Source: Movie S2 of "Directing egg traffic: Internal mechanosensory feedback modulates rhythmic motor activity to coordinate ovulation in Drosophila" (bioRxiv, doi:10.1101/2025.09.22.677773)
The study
The authors study neurons that express the channel gene tmc, one in each lateral oviduct of the adult female fly (mdn-LO neurons), and test their role in moving eggs from the paired lateral oviducts into the common oviduct.

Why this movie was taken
The cell bodies on the oviduct shift out of focus when the tissue moves, so the authors imaged the neurons' axon endings in the abdominal part of the ventral nerve cord (VNC) instead. VNC and reproductive tract were dissected together in saline, with the median abdominal nerve joining them left intact; Movie S3 is the cut-nerve counterpart. According to the text, tmc-GAL4 drives the calcium sensor GCaMP7s (brighter when calcium rises). Single confocal panel in false colour: the printed bar runs from 0 (dark purple) through blue, cyan, white, green and yellow to 134 (red), units not given. 300 frames; frame interval and spatial scale not stated. No label identifies individual structures or marks contractions.

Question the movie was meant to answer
Does the calcium signal in these axon endings change over time while the lateral oviducts contract spontaneously, and if so, where and how?

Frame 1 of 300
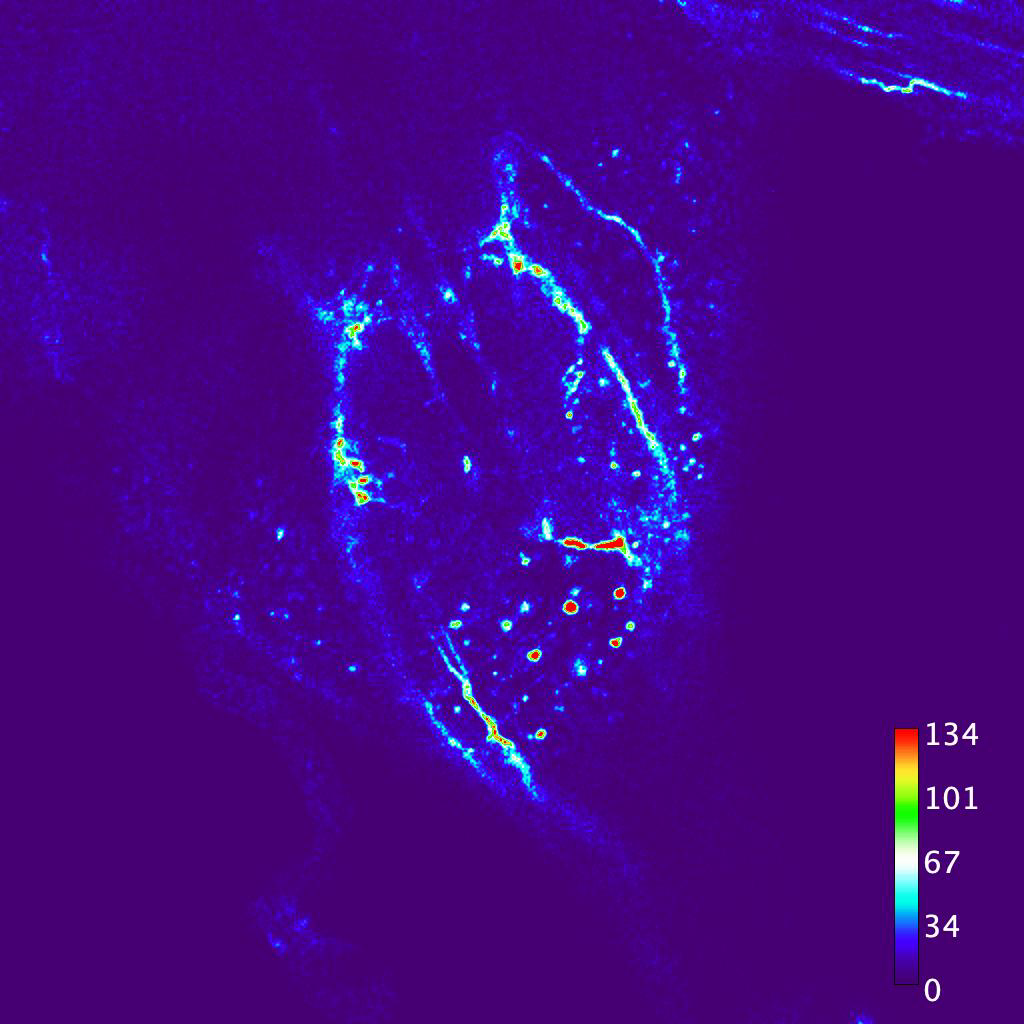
The mdn-LO neurons, one on each lateral oviduct, send axons through the median abdominal nerve into the abdominal VNC, linking the duct to central circuits. TMC proteins contribute to mechanosensation in other fly neurons, so these cells probably sense deformation of the duct wall. If they do, a contraction or a passing egg would depolarise the oviduct ending, spikes would travel up the nerve, and voltage-gated calcium channels would admit calcium at the central terminals, brightening GCaMP7s. Because the nerve is intact, spontaneous contractions can still reach these terminals; the experiment asks whether calcium there fluctuates.

At the start, the labelled fibres run along both sides of the tapering neuropil. Thin axons gather toward its narrow end and continue as a faint trunk, probably the median abdominal nerve. Beaded swellings on one flank and along the opposite tract resemble varicosities, where release sites often lie. A short transverse process and several round spots already reach the top of the scale, while most fibres are dimmer. This could reflect resting calcium, ongoing activity, or simply more sensor or thicker neurites; some spots could be autofluorescent, and tmc-GAL4 may label other neurons. One frame cannot separate these, and the oviduct's contractile state is not visible.

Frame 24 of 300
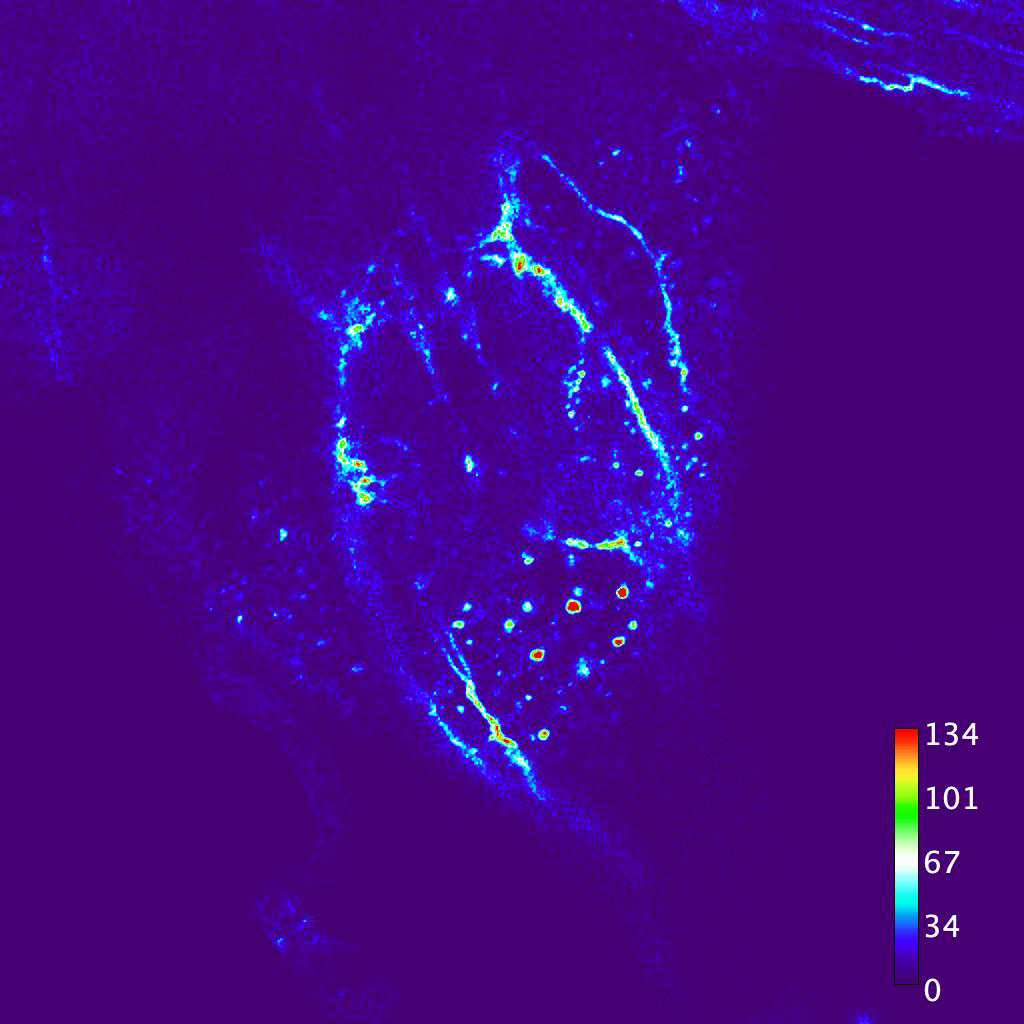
Calcium is probably falling in the short transverse process, which starts at the top of the scale and declines to mid-scale. The drop is steepest at first and then slows; the inner part and the small branch at its tip fade before the outer end. That course fits recovery from a calcium rise that began before recording, with pumps and exchangers clearing calcium as GCaMP7s releases it. Saturation hides the starting peak, so neither its size nor a decay rate can be read.

The beaded swellings on the opposite flank dim more modestly, while the long tract beside the process and the fibres converging on the nerve hold nearly steady. The bright round spots stay saturated, which makes autofluorescence or stable sensor accumulation more likely for them than ongoing activity. Uniform bleaching would not spare these neighbours, but a slight tissue shift could have carried the thin process partly out of focus.

The only new rise is small and brief: around frames 5 to 8 an isolated bead inside the long tract and a patch of fine neurites just beyond the outer end of the process brighten while the process itself is dimming. A few spikes in a separate neurite could do this. A link to contraction remains untested.

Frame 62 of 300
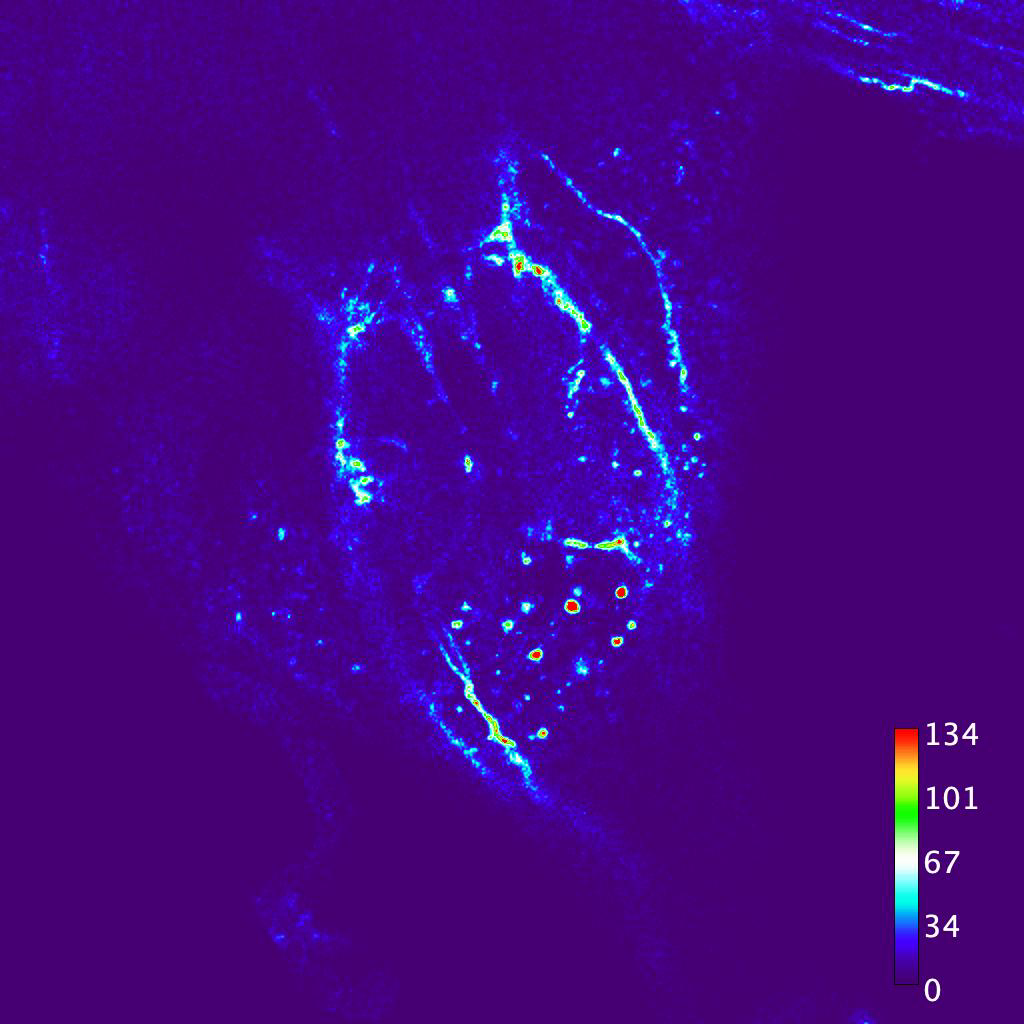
A brief calcium rise passes through fine beaded branches just inside the long tract, on the same side as the transverse process. It begins after frame 24; by frame 30 one bead cluster nears the top of the scale and a second group, nearer the transverse process, also brightens. Both are back near their starting level by frame 37 and stay there through frame 62. Tissue motion is an unlikely cause, because the transverse process and round spots barely change.

Probably a short burst of spikes opened calcium channels concentrated at the varicosities, and clearance quickly restored the resting level. The adjoining upper tract brightens only slightly, perhaps because axon shafts admit less calcium. The opposite flank shows no matching rise, so the activity is one-sided, as if one neuron fired, although the frames cannot assign it to one oviduct or confirm a contraction.

The transverse process has levelled off, consistent with its earlier recovery.

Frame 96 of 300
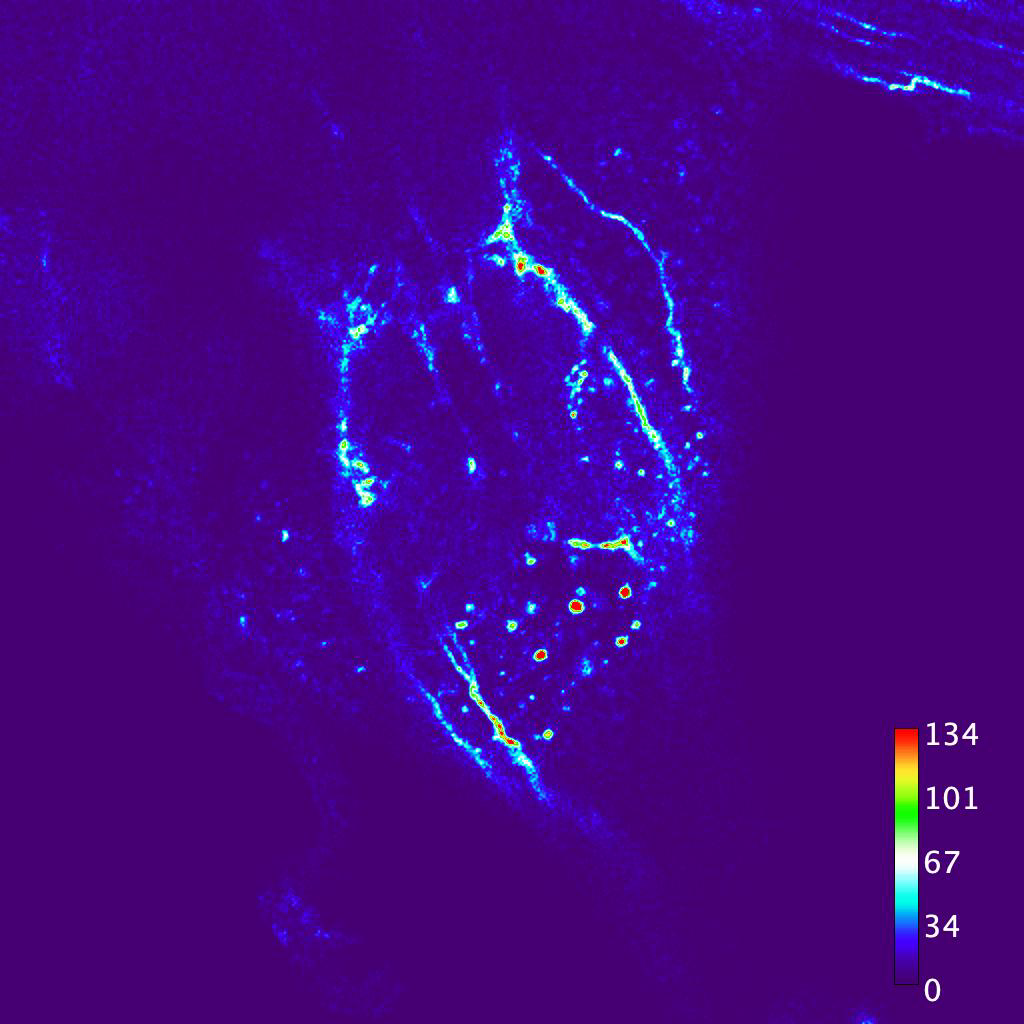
The mdn-LO terminals stay largely quiet, so the earlier burst does not repeat in this stretch. The fine beaded branches inside the long tract, which flared around frame 30, remain near their resting level, and the varicosities on the opposite flank show no clear rise. Calcium entry and clearance therefore seem roughly balanced in most of the arbor, suggesting that firing is intermittent or stays too low for GCaMP7s to report.

Two modest exceptions are the transverse process, which ends slightly brighter along its length, and the thin outer fibre converging on the nerve, which becomes more continuous. A small calcium increase could do this, but the whole neuropil also shifts slightly, so these thin neurites may simply have moved further into focus. The shift could come from contractions pulling through the nerve or from passive drift. If contractions continued here, they did not evoke another burst like the earlier one in the sampled frames.

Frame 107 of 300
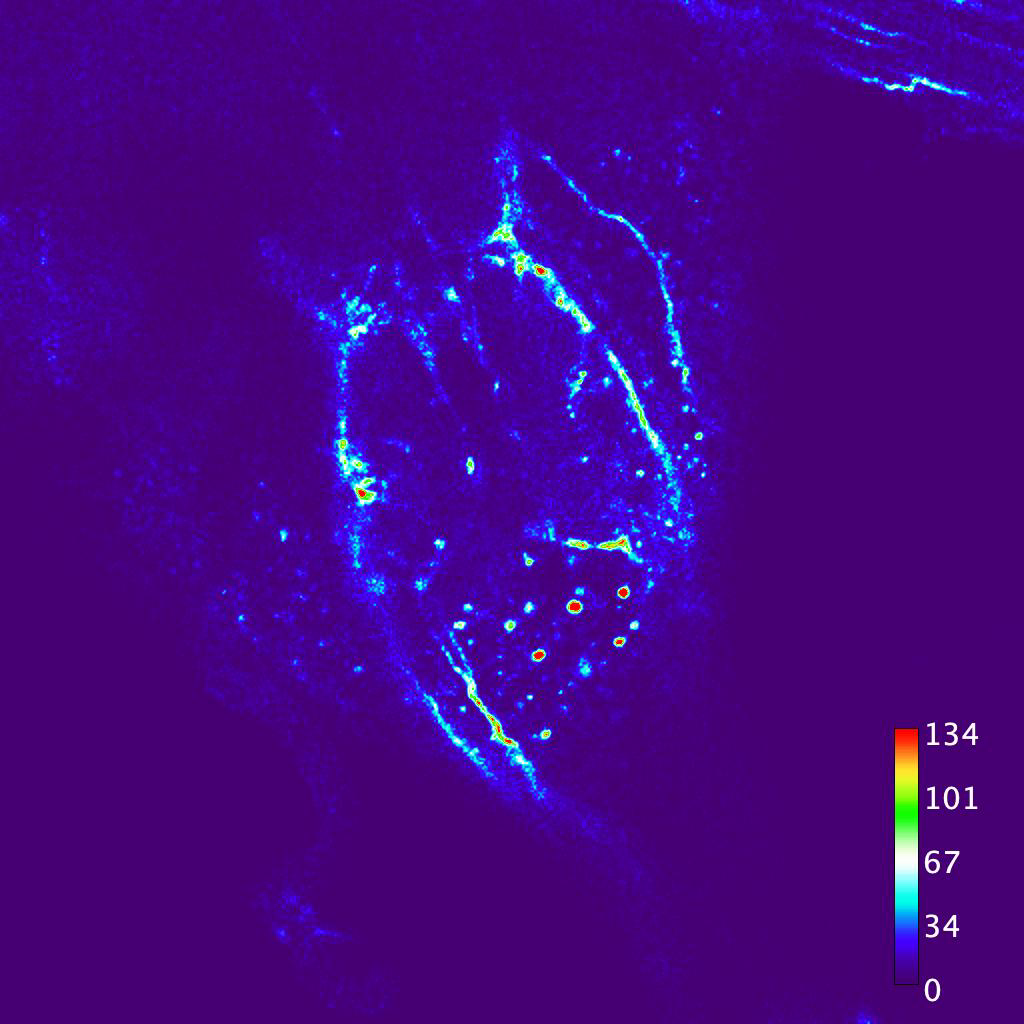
Calcium now rises abruptly on the flank that stayed quiet during the earlier burst. This flank is near rest through frame 105, apart from a slight creep upward in the tract. At frame 106 the faint tract running toward the nerve and a small branch point just inside it are already well up, while the lowest varicosities have only begun to brighten; by frame 107 these reach the top of the scale in places and the varicosities above them are starting to follow. The fibres converging on the nerve brighten faintly as well.

This sequence suggests a volley of spikes opening calcium channels in one axon and its terminals, and the early tract signal with a brighter nerve root fits entry through the median abdominal nerve. Spikes should cross so short a path much faster than this, so the lag of the varicosities probably reflects slower filling of bulky endings rather than conduction; the direction of travel remains a guess.

The uppermost arbor of this flank and the opposite long tract, transverse process and round spots barely respond, so the activity begins on one side. The two sides can therefore be active at different times, as separate left and right neurons might be. The tissue also shifts slightly: a contraction could cause both the pull and the firing, but a focus change may add to the brightening.

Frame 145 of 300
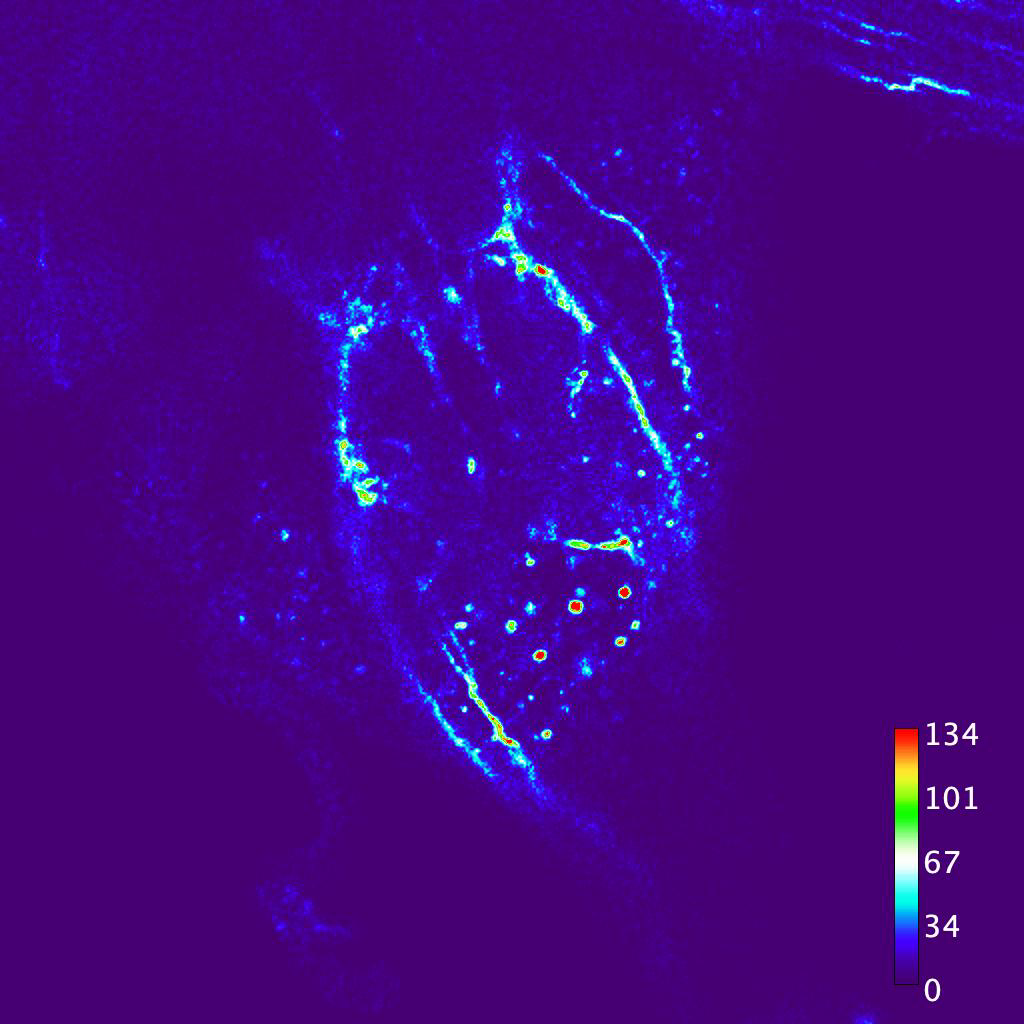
The flank that fired at frame 107 now recovers, at different speeds in its different parts and not completely. The tract leading toward the nerve and the branch points just inside it peak around frame 108 and are half recovered by about frames 117 to 119. The varicosities peak later, near frame 111, when more of them reach the top of the scale, and give up half of their rise only near frame 140. At frame 145 they still sit roughly a quarter above their level before the burst, and the tract also stays somewhat raised.

Thin axon, with much membrane for its volume, probably clears a brief calcium load quickly, while varicosities rich in calcium channels would take in more and hold it longer; continued low-rate firing could also keep them raised. Bead saturation prevents a strict comparison of decay rates. The tissue is back near its earlier position while the signal stays high, and the round spots hold nearly steady, so a focus change is an unlikely cause.

Two isolated beads inside the opposite tract also flash at frames 108 to 109, although the fine branches around them respond little. The event was therefore mainly, not strictly, one-sided: a crossing neurite or a weakly shared input could explain this. No further burst follows, and the relation to contraction stays unknown.

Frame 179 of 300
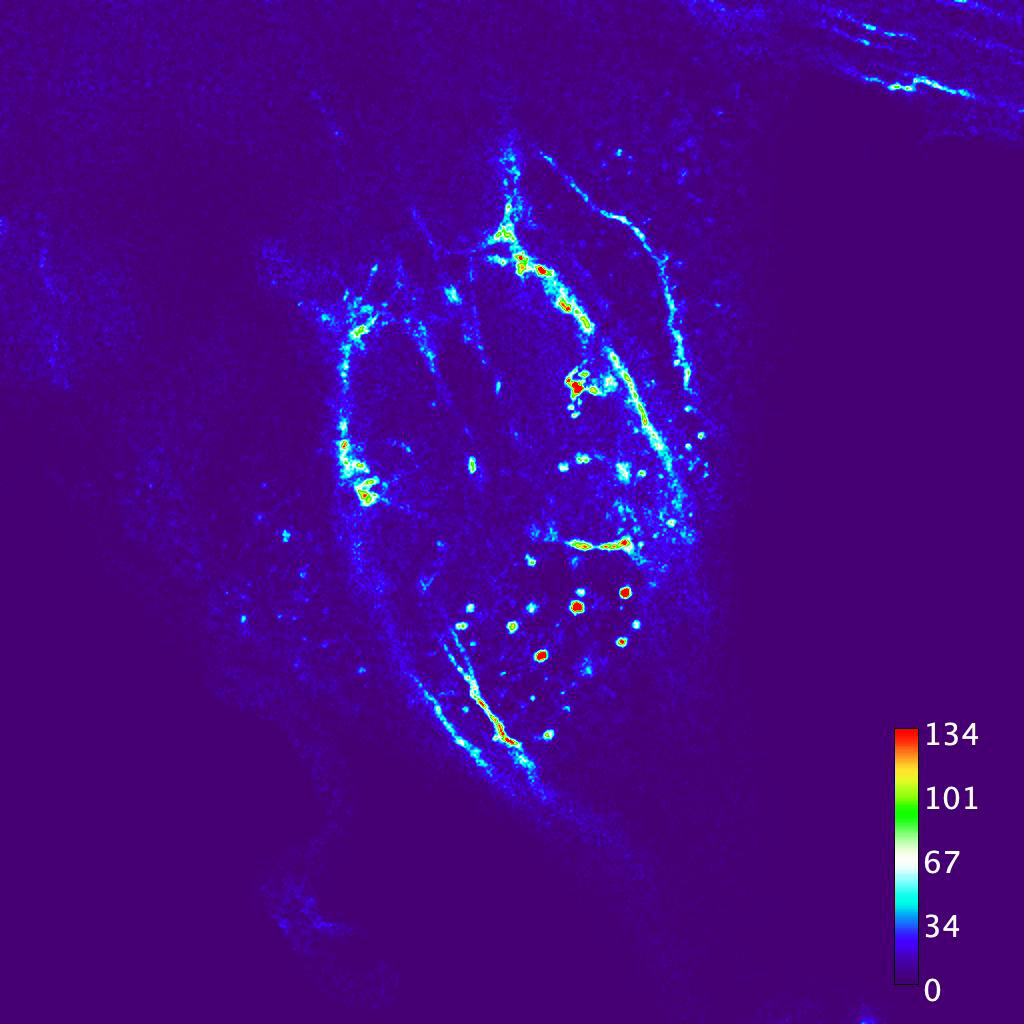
Calcium rises again in the same fine branches that flared around frame 30, just inside the long tract. They sit near rest, creeping up only slightly, through frame 176; at frame 177 both the separate group nearer the transverse process and the main bead cluster jump, and by 179 the cluster reaches the top of the scale. The set of sites nearly repeats that of frame 30. The adjoining upper tract brightens modestly. The round spots and transverse process barely change, so a focus shift is unlikely.

The opposite flank had its own short rise at frames 156 to 157, half gone within about two frames. Its varicosities brightened, but the branches that lit with them form a different set from frame 107: a beaded string reaching farther toward the midline, while the spot that dominated then hardly responds. The tract rises less and the fibres toward the nerve do not clearly rise. A slight tissue shift accompanies the onset.

The right-left timing still differs, and one side now shows two activity patterns. Spike bursts in more than one neuron, or in different branches of one neuron, would explain this. Contracting oviducts could drive them, but so could central input onto the terminals or another tmc-GAL4 neuron; without a contraction record, these remain open.

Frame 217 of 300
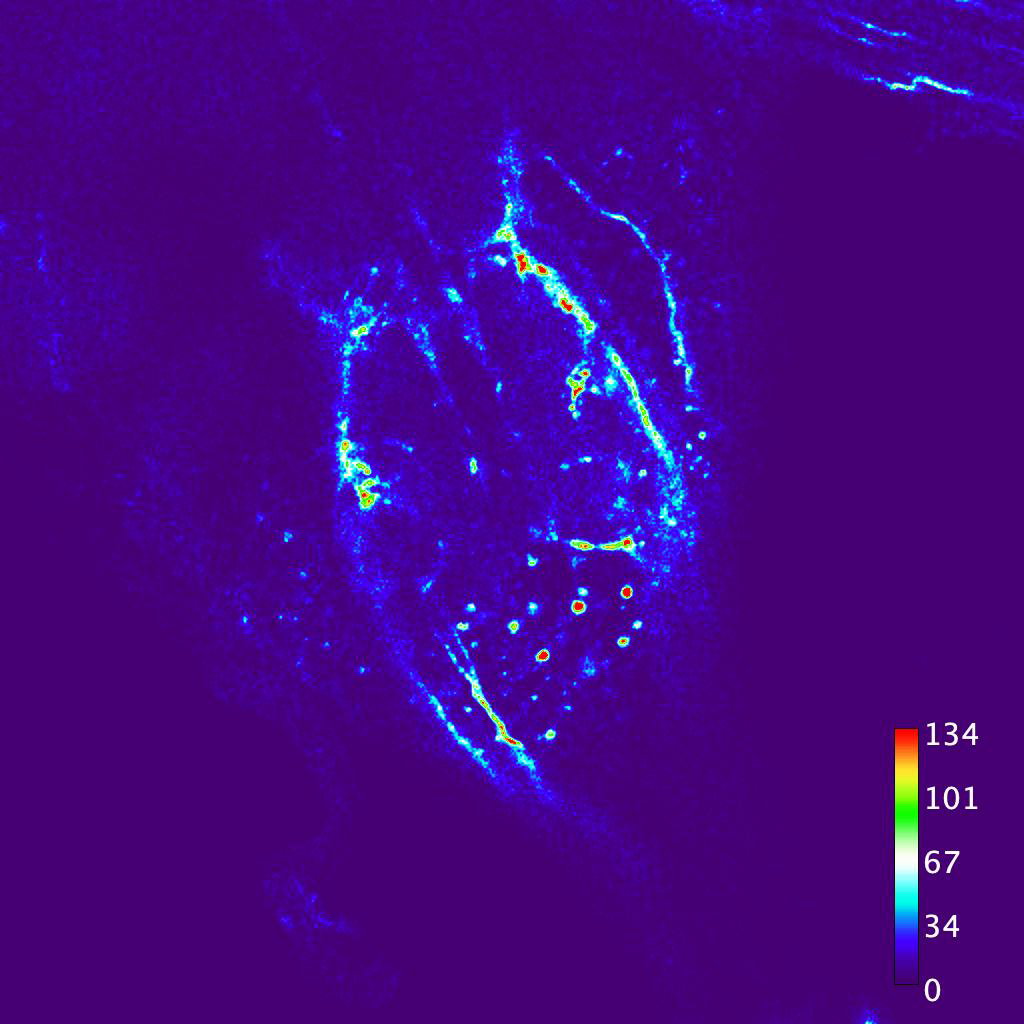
A second wave of calcium is added to the burst in the fine branches, and this side then fails to return to rest. At frame 183 the main bead cluster steps up again, and now the upper tract, the lower course of the long tract and diffuse neurites beside it brighten sharply, while the group nearer the transverse process gets no new rise and keeps fading. The sites differ from those of frame 177, so a second neuron, or a spike train reaching other branches of the same one, probably became active.

The signal then decays to a plateau. The cluster falls until about frame 200 and remains about half again as bright as before the burst through frame 217; the upper tract stays about a fifth brighter, and even the smaller group stays raised. The round spots and transverse process show no matching step, which argues against focus. Continued firing, slow clearance or release from stores could hold calcium up.

The opposite flank also responds, with a small pulse at frames 187 to 189 in its lowest varicosities, tract and branch points. It follows the frame 183 wave by only about five frames, which may be coincidence or weak coupling between the sides. Whether either followed a contraction remains unknown.

